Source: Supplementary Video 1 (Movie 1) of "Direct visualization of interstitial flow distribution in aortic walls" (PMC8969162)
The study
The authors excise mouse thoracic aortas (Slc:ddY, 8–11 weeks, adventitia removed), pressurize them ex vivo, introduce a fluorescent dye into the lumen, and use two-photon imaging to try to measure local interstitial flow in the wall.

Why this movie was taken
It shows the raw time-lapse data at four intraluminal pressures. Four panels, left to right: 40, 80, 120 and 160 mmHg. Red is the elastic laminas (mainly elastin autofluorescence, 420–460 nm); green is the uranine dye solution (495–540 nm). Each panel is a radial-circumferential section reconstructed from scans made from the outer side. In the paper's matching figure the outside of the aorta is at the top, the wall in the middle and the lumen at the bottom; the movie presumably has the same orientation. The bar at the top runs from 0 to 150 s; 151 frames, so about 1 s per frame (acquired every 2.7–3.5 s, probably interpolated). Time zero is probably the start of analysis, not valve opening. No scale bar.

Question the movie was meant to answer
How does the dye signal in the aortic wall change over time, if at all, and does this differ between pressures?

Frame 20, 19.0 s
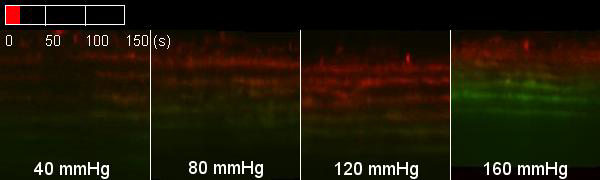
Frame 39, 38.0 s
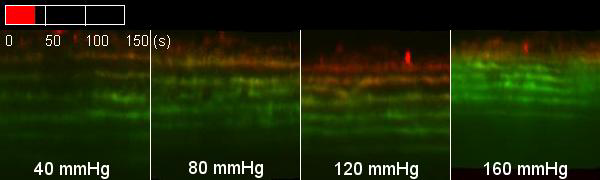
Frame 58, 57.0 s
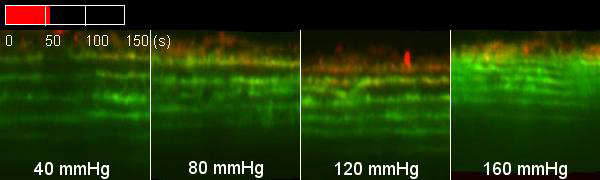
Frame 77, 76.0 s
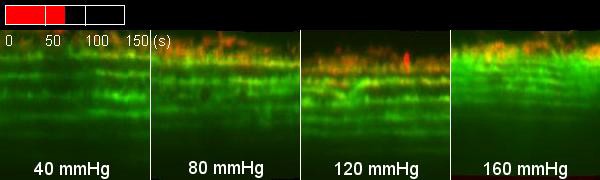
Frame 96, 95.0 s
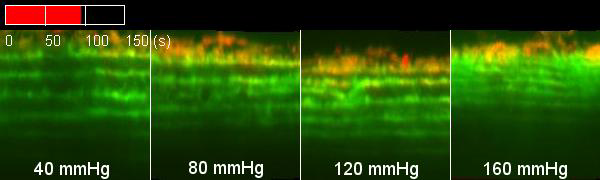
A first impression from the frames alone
A diffuse, unlayered dye zone lies beside the banded media. In the frames, one side of the 160 mmHg wall fills as a diffuse column, reaches the outer laminas by about 38 s, and becomes the strongest outer-media dye zone by about 70-95 s. Dye beside it stays in lamina-parallel bands. Laminas are also poorly resolved there at baseline. Inference: a lamina gap, branch origin or damaged region could provide a low-resistance radial route. A tilted or poorly focused wall could also blur the bands. Circumferential averaging would mix two behaviours and could help explain the lead at 160 mmHg.

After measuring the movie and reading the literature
Blurred wall strip, no clear dye leak
At 160 mmHg one edge of the mouse aorta image really lacks the layered dye pattern, but dye does not reach it sooner than most of the wall, so a blurred or irregular strip explains it better than a leak.

What cannot be settled comes first: there is one movie and one strip, with no neighbouring sections, so whether the strip is blurred by optics or built differently is untested.

The strip itself is real. At the right edge of the 160 mmHg panel, and in none of the other three panels, the dye forms a smooth column where neighbouring media shows stripes along the laminas. Stripe contrast is roughly half the central value or less. The published Fig. 3d shows it without comment.

A short-circuit for fluid should deliver dye early, most of all to the outer wall. Timed against its own plateau and corrected for the slope of the laminas, the strip fills later than the centre at 13 of 15 depths for each of three thresholds, and later than the left flank at 15 of 15. One comparison goes the other way. Against the banded media immediately beside it, the strip is later at only 7 to 10 of 15 depths, and its outer part leads by 1.3-1.4 s. That lead shrinks to 0.4 s without slope correction, and is below the 2.7-3.5 s acquisition interval. At fixed grey levels the lead is 2.3-4.1 s, but such levels depend on how bright the strip is. The slow neighbour, as much as the strip, makes this difference, since the left flank is ahead of both. Artificially advancing the strip by 3 s was detected as 2.8-2.9 s in the outer wall. Small right-edge lags also occur at 80 and 120 mmHg, where stripes are sharp, so the lag is not biology worth claiming.

Loss of layering precedes dye in the elastin channel overall, though in the outer wall that baseline is not distinctive. Inner laminas enter the strip, against a full-thickness gap. Lumen dye looks dimmer beneath this strip and the left flank, as light loss would give, and residual adventitia is known to hide laminas in this preparation. Against optics alone, blur does not follow the bright outer bodies, and the outer strip ends brighter than the centre, as does the left flank. A local irregularity of the outer laminas is therefore a serious rival.

Leaving the strip out changes the averaged front speed by about 1% or less, so it does not explain the lead at 160 mmHg. The authors average around the circumference and list circumferential heterogeneity as a limitation.

Verdict: the diffuse strip is confirmed, the leak is not supported. An elastin stack through adjacent sections would decide between blur and structure.

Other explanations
1. Real local irregularity of the outer laminas, holding more dye, without clearly faster flow: about 37%. For: inner laminas continue while outer bands fade; bright outer media; small outer lead over the neighbour. Against: left flank equally bright; outer red baseline contrast not distinctive. 
2. Low-resistance radial route (gap, branch): about 8%. For: columnar look; outer lead over the neighbour of 1.3-1.4 s by own plateau and up to 4.1 s at fixed level; steeper front, 1.81 against 1.51 px/s in columns 45-117 at 50%. Against: the inner part is late, the left flank is ahead at 15 of 15 depths, inner laminas continue, and a 3-s advance of the traces would be recovered. Intercostal arteries were cauterised; a stump is possible. 
3. In-plane tilt alone: about 3%; ~0.1 px per column cannot erase bands inside 4-6 px bins. 
4. Laser damage, which the authors met in other data: about 2%; in their case intensity fell to zero, here it rises.

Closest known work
PMC8969162 (opened; nearest): same data; Fig. 3d shows the strip and Fig. S4 a cause of lost laminas; neither analyses it. What is left is only the column-wise timing reported here. 
PMC13193004 (opened, passages): injected human aorta shows diffuse 'extravasation' or lamina-parallel 'delamination'; a similar pair of patterns, but forced injection with damage at a larger scale. 
PMC4938088 (opened, passages): imaging-based models of rat medial permeability under pressure; no local dye columns in the passages read. 
PMC4917891 (abstract only): scattered endothelial permeability hotspots near branches in rabbit aorta. 
PMC7005079 (abstract only): same method family, heterogeneous strain of laminas, no dye.

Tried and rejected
Early arrival against the centre and left flank: rejected by own-plateau timing; against the immediate neighbour it was not fully rejected in the outer five depths. My first draft said later 'at every threshold'; narrowed. Strip biasing the averaged 160 mmHg front: change about 1% or less. Rounded outer body as cause of blur: not supported. Green saturation: at most about 1.2% of pixels, labels and borders included. Uniqueness of the bright zone: rejected, left flank similar.

